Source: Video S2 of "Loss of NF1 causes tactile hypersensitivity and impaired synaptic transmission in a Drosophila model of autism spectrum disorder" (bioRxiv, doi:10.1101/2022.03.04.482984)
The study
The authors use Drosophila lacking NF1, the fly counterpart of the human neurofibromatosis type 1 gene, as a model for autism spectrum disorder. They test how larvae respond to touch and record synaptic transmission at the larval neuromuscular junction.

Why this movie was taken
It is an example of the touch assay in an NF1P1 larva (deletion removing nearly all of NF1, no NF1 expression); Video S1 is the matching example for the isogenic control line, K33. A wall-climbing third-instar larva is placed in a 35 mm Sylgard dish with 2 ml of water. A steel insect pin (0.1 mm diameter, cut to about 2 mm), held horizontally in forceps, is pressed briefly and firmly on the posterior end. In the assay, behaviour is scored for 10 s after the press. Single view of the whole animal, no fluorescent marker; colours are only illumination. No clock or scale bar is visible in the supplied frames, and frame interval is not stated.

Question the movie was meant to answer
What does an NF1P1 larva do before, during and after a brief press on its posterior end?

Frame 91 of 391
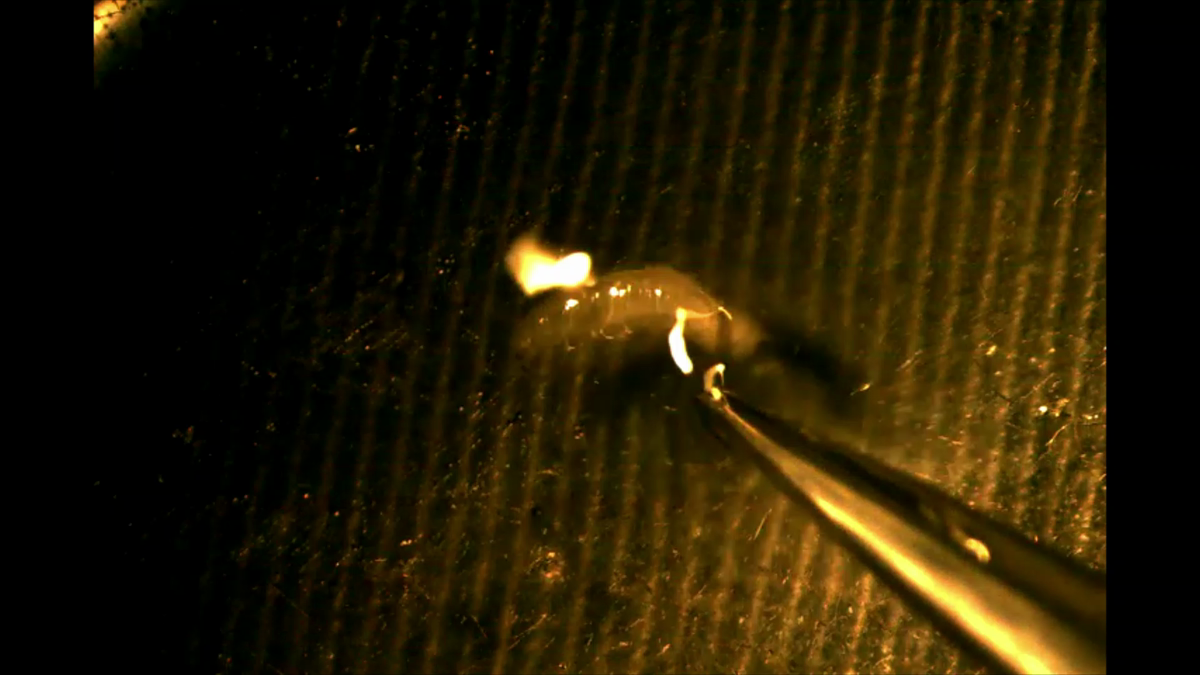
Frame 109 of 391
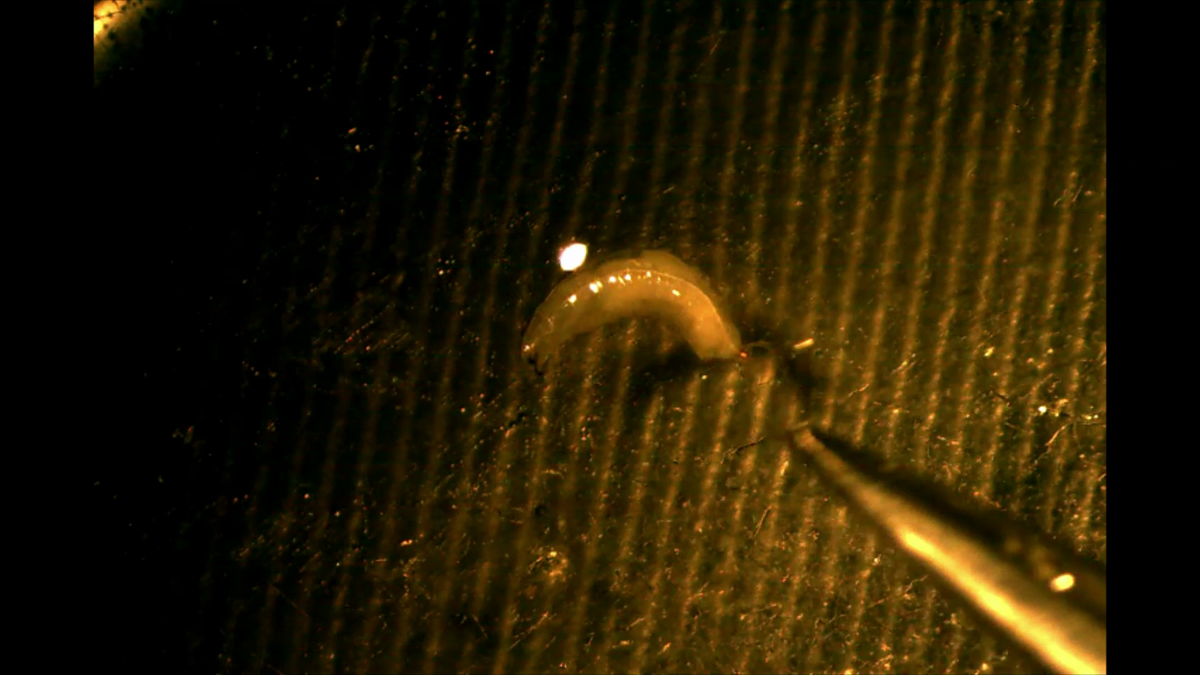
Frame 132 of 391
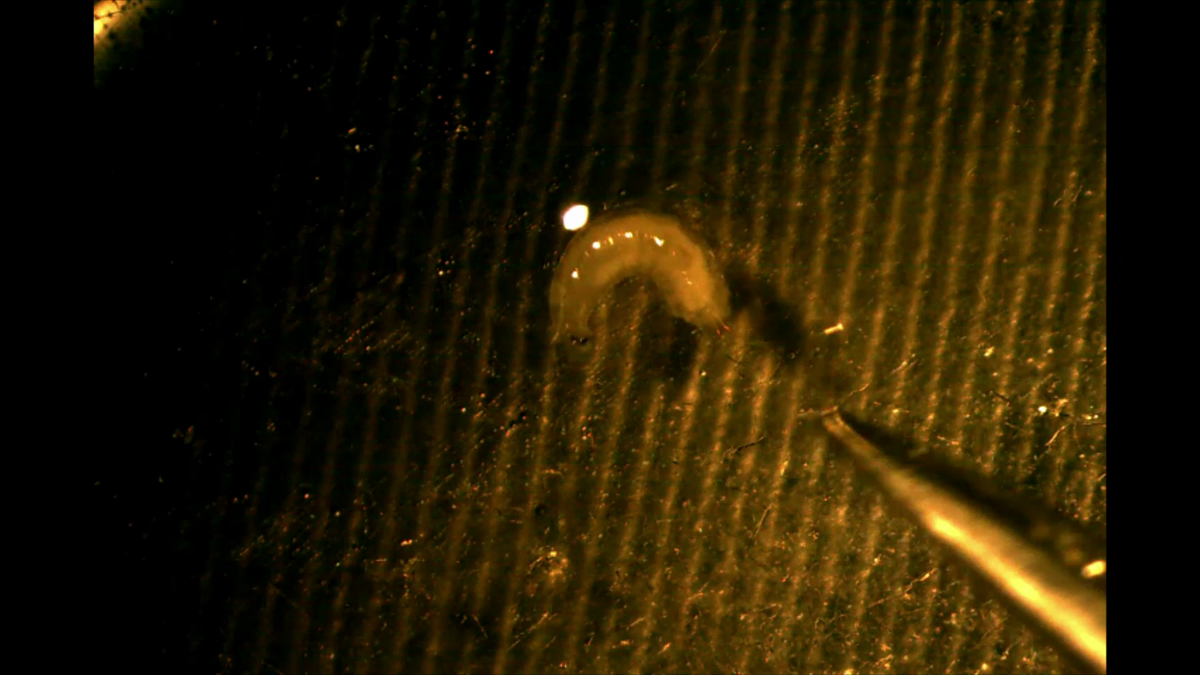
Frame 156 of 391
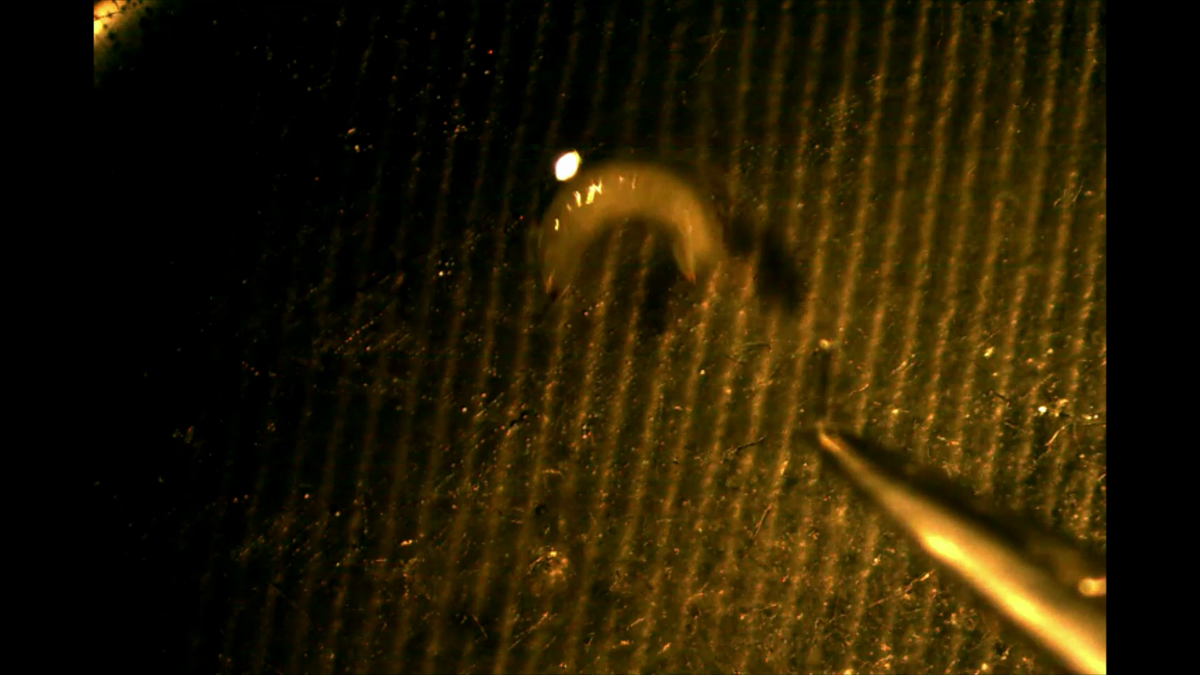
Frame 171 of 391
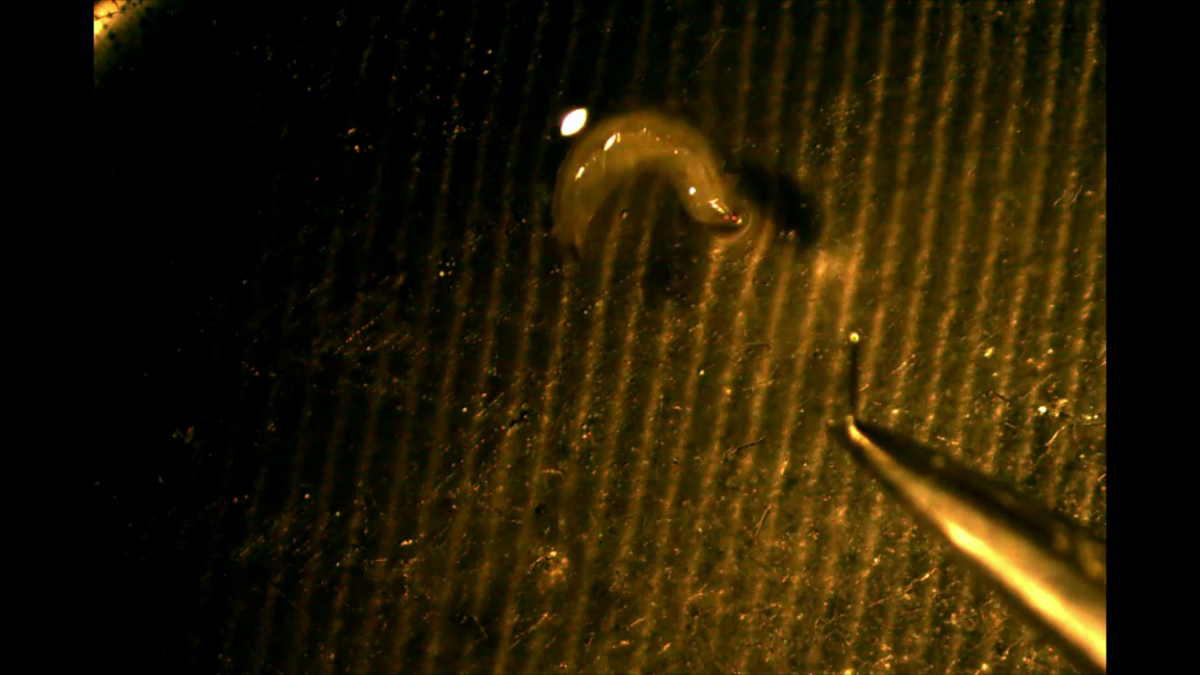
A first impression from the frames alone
A tail press evokes C-bending and two complete lateral rolls, with no forward escape crawl in view. Frames: the pin lies across the rear segments (79-91). The body arches while still held (91), stays curled as the pin clears (101-112), then makes two full turns about its long axis, tracked by spiracles, tracheae and mouthparts. Established knowledge: posterior touch usually promotes forward crawling, while rolling is typical of strong noxious stimuli, especially to mid-body segments. Inference: the tail input reached a circuit state normally used for nociception, through sensory gain, lower central inhibition or stronger motor output. A press that was simply harder, or further forward than intended, could do the same. The study reports responsiveness as its readout, so the mismatch between site and action is the part worth following.

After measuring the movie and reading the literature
Pinched NF1-mutant larva rolls, as its paper reports
One fly larva lacking NF1 curls and rolls over twice after a pin is pressed on its tail, which is the response the authors made this movie to show and counted in about 80% of mutants against about 10% of controls.

The first reader saw correctly, in one larva. In this NF1-null animal a pin comes to lie across the rear, is pressed at about frames 73-90, and the body arches at frame 91 before the pin has left it. The bend is held while the pin clears. The landmarks then pass in a fixed order: tracheae, flank, mouth hooks, the other flank, and spiracles on the inner curve. Dorsal is up again near frame 168, and the order repeats by about 225-235. That is two complete turns in one direction, the animal moving sideways, convex side first, out of the top of the view. One turn takes about 60 frames, or 2 s if the file plays at 30 frames per second, an assumption. Published rolls take 1.6-1.7 s.

The one control movie behaves as the paper says. The K33 larva is pressed slightly more briefly and nearer the tail tip, and neither holds a C-bend nor turns over. It does not crawl away either: it slides about 14% of a body length over 190 frames. This matters. The reader argued that tail touch should give forward crawling, so a roll signals misrouting. The premise has support, since wasp attacks on rear segments mostly give forward locomotion and mid-body attacks give rolling. But under water, in this assay, the control did not crawl, so nothing shows that a crawl was replaced by a roll.

The paper already contains the observation. Its figure draws the pin across the rear and a curling larva; only a full turn counts; about 80% of NF1P1 larvae respond against about 10% of K33, blinded and rescued by neuronal NF1. Lowering Ras64B or Ras85D in neurons also restores control levels, and db-cAMP does not. The reader's three routes were tested for sufficiency: knockdown in sensory, GABAergic or glutamatergic neurons has no effect, whereas cholinergic knockdown does. A central, cholinergic rise in excitability is the best-supported cause, though it is not seen in the movie and the authors call their evidence correlational.

Against my reading: the mutant's press is a little longer (about 20 frames against 17) and further forward (17-18% against 10-14% from the tail), and force is not calibrated, so these two clips alone cannot prove a genotype effect. The pin was not mid-abdominal, and clip differences would not explain the blinded population counts.

What remains unreported is small: number and period of turns, and the bend starting before release. Pressing several body sites at known force would separate a general fall in roll threshold from a tail-specific change. Verdict: real, and already the headline result of its own paper.

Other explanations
1. Harder, longer or more forward press in this clip. For: pin ~17-18% from the tail v ~10-14% in the control; firm contact about 20 frames (73-93) v about 17 (54-70); hand-applied force. Against: both lie in the rear fifth, neither is mid-abdominal; the assay was blinded and care taken over pressure. As explanation of the difference between these two clips: 0.15; of the population result: 0.03.
2. Tail-specific misrouting: posterior touch that should drive crawling now drives rolling. For: wasp attacks on A6-A8 mostly give forward locomotion, A2-A5 attacks rolling. Against: the 1 K33 control does not crawl either (centroid shifts ~40 px, ~14% of body length, over frames 78-268 in a slow slide), so no crawl is seen to be replaced; no other site was tested. 0.06.
3. Nociceptor gain, loss of GABAergic inhibition, or stronger motor output, the first reader's three routes. Against: ppk/P0163, Gad1 and vGlut knockdowns each give no hypersensitivity. These are sufficiency tests in single classes, so a joint or circuit-level contribution stays possible. 0.15 together.
4. Passive turning by forceps or water surface. For: moving menisci around pin and larva at the press, so the first bend at 91 could be partly passive. Against: the pin is clear by about 101-105, the bend then deepens, and most of roll 1 and all of roll 2 come later in one direction. 0.02 for the rolls.
5. Splice or repeated footage. Repeated frames fit the low capture rate and position advances steadily. 0.01.

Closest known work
Nearest: source preprint 10.1101/2022.03.04.482984 (opened): same movie, same result.
PMC10198605, eNeuro 2023 (passages opened): same posterior press and 360-degree criterion, cites this footage; adds timing of NF1 need and drugs; Nf1P1 and K33 crawl equal distances on agarose.
PMC3808285, wasp attacks (opened): forward locomotion most frequent for A6-A8, rolling much more likely at A2-A5; the first reader's premise in wild-type animals with another stimulus.
PMC13615696, rolling motor pattern (opened): C-bend then rotation, 1.60-1.70 s per turn with optogenetic nociceptor activation; here ~2.0 s if 30 fps.
PMC9678358, localised poking (passages opened): mid-segments poked.
PMC5869015, PMC11357356: abstract openings only.
Left as new: only unplotted details of one larva (two turns, turn period, bend beginning before release).

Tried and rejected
Fixed-threshold segmentation of the mutant merged larva with substrate stripes and was discarded; a check returned nothing. Background subtraction with frames after the larva left worked for position, less well for shape. Roll phase was read from landmarks by eye, not fitted. Press force could not be measured: indentation is hidden by menisci and focus change in both clips. Segment identity under the pin was not read; position is a fraction of body length. An earlier estimate that the control press lasted about 18 frames was rechecked and is about 17, from about 54 to 70. Searches on stimulus site and rolling showed no study of NF1 and stimulus site among the titles returned.

